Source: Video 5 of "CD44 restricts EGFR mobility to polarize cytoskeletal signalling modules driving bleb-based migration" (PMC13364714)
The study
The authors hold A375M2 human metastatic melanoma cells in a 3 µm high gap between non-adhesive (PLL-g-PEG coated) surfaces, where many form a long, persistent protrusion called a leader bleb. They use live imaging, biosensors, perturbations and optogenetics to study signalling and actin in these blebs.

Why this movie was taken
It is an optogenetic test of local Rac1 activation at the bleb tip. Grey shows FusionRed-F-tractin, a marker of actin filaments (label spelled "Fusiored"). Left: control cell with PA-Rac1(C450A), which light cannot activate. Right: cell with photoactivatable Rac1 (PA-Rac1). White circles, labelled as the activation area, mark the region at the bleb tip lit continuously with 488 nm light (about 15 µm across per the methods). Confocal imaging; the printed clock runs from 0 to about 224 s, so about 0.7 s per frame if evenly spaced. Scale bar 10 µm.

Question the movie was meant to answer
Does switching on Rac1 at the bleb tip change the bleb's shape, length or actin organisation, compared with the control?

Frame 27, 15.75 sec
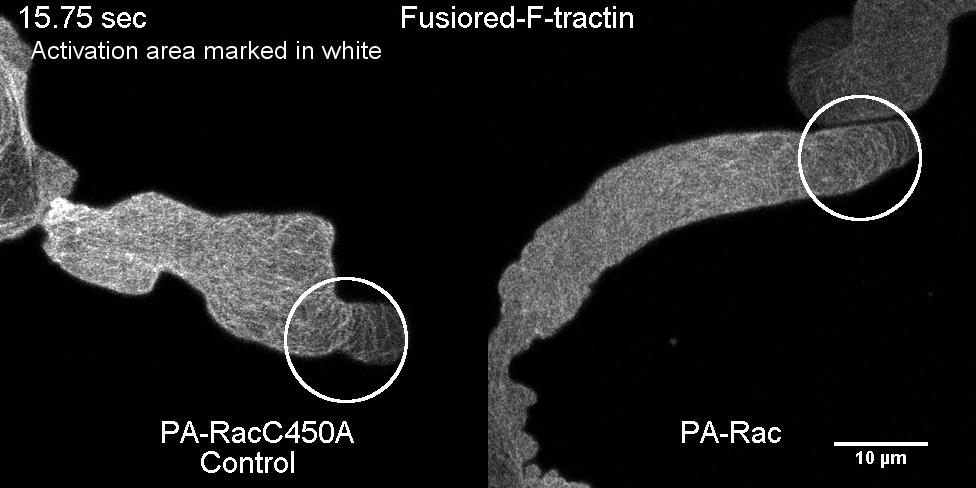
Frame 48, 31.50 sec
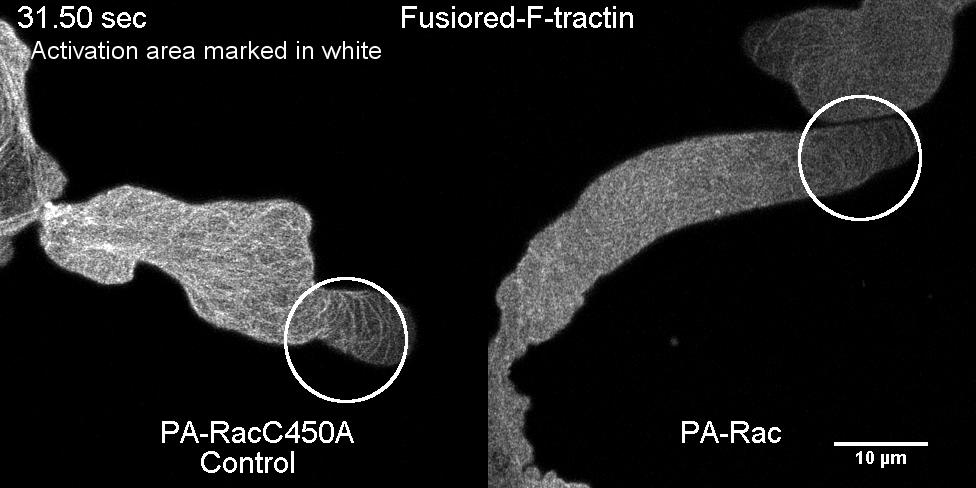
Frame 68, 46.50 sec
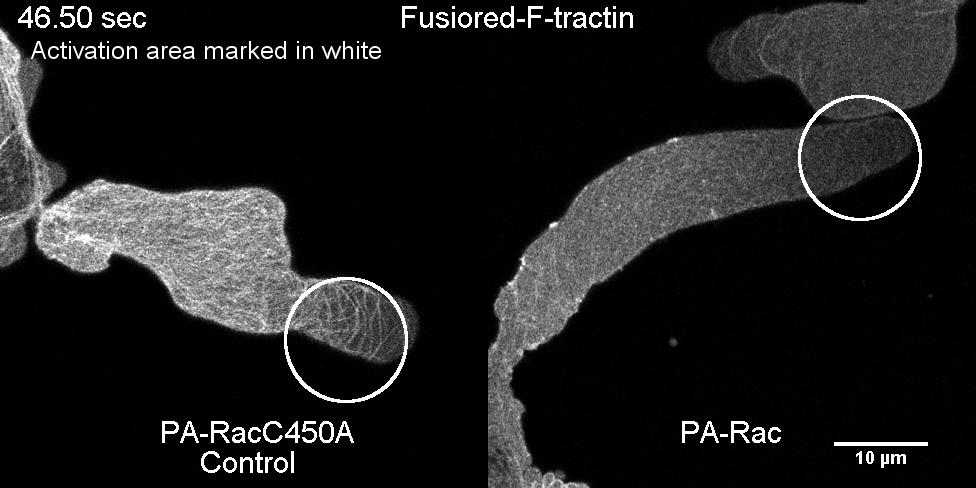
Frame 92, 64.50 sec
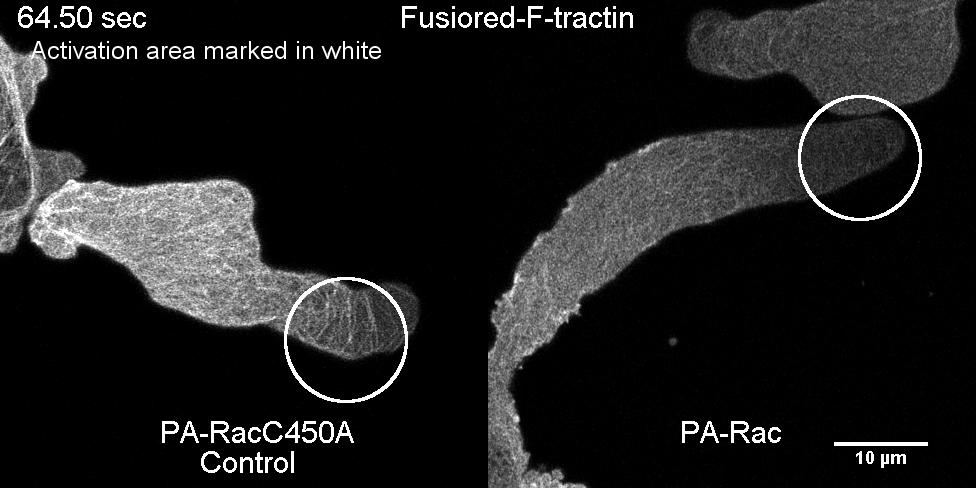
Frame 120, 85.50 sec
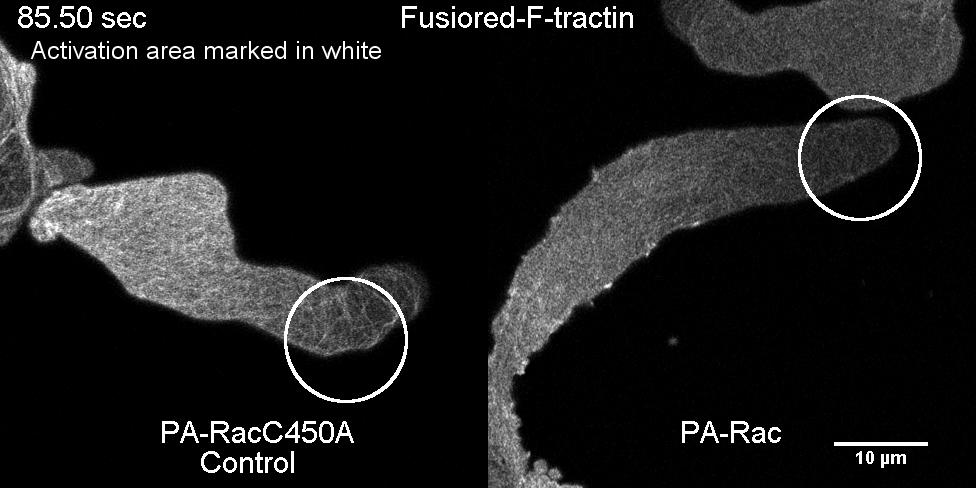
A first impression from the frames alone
After the first apparent light dose the PA-Rac1 bleb stops forming new tip caps and slowly shortens, while its shaft cortex keeps flowing. Seen: the tip holds or creeps forward before about 15 s, then draws back by nearly 5 µm in total, with no F-tractin-poor cap and no new nested arcs. The control keeps making both. Shaft flow in the notes stays at about 2-4 µm/min. Known: Rac1 drives branched actin through WAVE and Arp2/3. Inference: Rac1-driven actin at the tip may hold membrane that would otherwise yield, so growth fails while rearward flow continues. The shortening need not involve stronger contraction. There is one cell per condition, and 488 nm light alone is not excluded.

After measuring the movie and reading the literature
Rac1-lit bleb stops growing and shortens
In the one cell shown with light-switchable Rac1, the long bleb stopped advancing and drew back about 3-4 µm while its tip was lit, as the paper itself reports, but the one control cell beside it carries no detectable mark of the light, so this pair cannot prove that Rac1 is the cause.

What fails comes first. The claim needs a control given the same light, and the one control shown does not pass. In the single PA-Rac1 cell, F-tractin in the circle drops by about a fifth at frame 26 (15 s) and every five frames after. The control circle shows no such pulses, although a 3% dip would have been found, and its front leaves the circle by about frame 100. It was unlit, lit far more weakly, or re-timed. Longer unlit baselines, Arp2/3 inhibition, a membrane marker and light-off recovery cannot be tested from these files.

What is seen, in 1 of 1 PA-Rac1 bleb: the tip creeps forward before the light, then recedes about 3.3 µm on unobstructed rows and about 4.3 µm near the upper front. No dim cap is visible there afterwards, while the control keeps making them. A bright jagged rim appears late, as Rac1-driven edge actin would.

Several measurements went against the first reader. The lower flank was already retreating at 1.5 µm/min before the light. Flow did not merely continue: it rose from 2.0-3.0 to about 3.8 µm/min in the shaft, then fell, ending at 1.0-1.4 at the tip. After about 60 s the edge recedes at roughly the local flow speed, but at 15-45 s it recedes far more slowly, so simple passive carriage does not cover the whole event. Arc loss is confounded by bleaching, and arc contrast also falls in the unlit shaft. Of two untreated, unlit blebs in other movies, one holds and one drifts back at 0.4 µm/min.

The finding itself is the paper's. The video is titled as stalled elongation; the text reports shortening, bundle loss, tiny lamellipodial protrusions and retraction; Fig. 3f shows these two cells, and Fig. 3g reports shortening in the PA-Rac1 group (n = 15) and not in C450A (n = 18). Those data are the main reason to favour Rac1, at about 60% for this cell. That branched actin holds the membrane is inference; the Discussion already links Rac1 to Arp2/3 meshwork. In adherent PC-3 cells the same tool makes edges extend.

What is left as new is small: the timing of flow and edge in one cell, and a dose question about one control. Measuring FusionRed bleaching in all C450A blebs would settle whether it matters for Fig. 3g,h.

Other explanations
1. 488 nm light or photodamage alone, about 15%. For: the PA-Rac1 tip is bleached to 30%, the control is not. Against: the paper's C450A group does not shorten, if equally lit; flow persists and a rim forms.
2. Spontaneous retreat already under way, about 20%. For: flank retreat starts at about 7 s, before light; 1 of 2 untreated unlit blebs drifts back at 0.4 µm/min. Against: the front still crept forward to about 13.5 s, and unlit drift is slower.
3. Increased contraction or rearward shift of the whole bleb, possibly downstream of Rac1; not separable here. For: flow rises by about 27-87%; the base is not wholly in view. Against: flow falls again while retreat goes on.
4. Separation from the neighbouring cell, about frames 60-100, about 5%. May alter the upper edge; later than the flank onset.
5. Threshold or bleaching artefact as the source of edge motion: rejected; locally normalised thresholds agree and outlines visibly recede.

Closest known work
Nearest: PMC13364714 (opened): the same movie and finding, n = 15 PA-Rac1 and 18 C450A blebs. Left as new: only a frame-by-frame onset, flow during activation, and the missing bleach mark in the displayed control.
PMC4029798 (opened at passages): PA-Rac1 lit in PC-3 cells extends lamellipodia after 1-4 min, then ruffles; same tool and edge response, but adherent cells extend.
PMC4522647 (opened at passages): A375 leader blebs have less actin at the tip and retrograde F-actin movement; no Rac optogenetics.
PMC4632591 (abstract only): model in which a reformed cortex draws the membrane back. PMC8253594 (abstract only): cofilin, cortical flow and leader blebs.

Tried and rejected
First edge tracker failed on the ring and fading signal. Shear-based flow was noisy, from -4 to 8.5 µm/min; replaced by block matching (integer a check, sub-pixel). Even there one window is unstable (x 775, frames 161-220: halves 1.32 and 0.14), and the x 856 window may include the edge late, so x 840 is used for the comparison. An apparent bleach patch in the control outside its circle was a moving edge. Left-panel brightness swings and dark frames 290-292 are panel-wide faults. The control series may have been re-timed; phase averages at periods 3-11 showed no bleaching, but pulses outside this range were not tested. A bleaching simulation for coherency was not run.

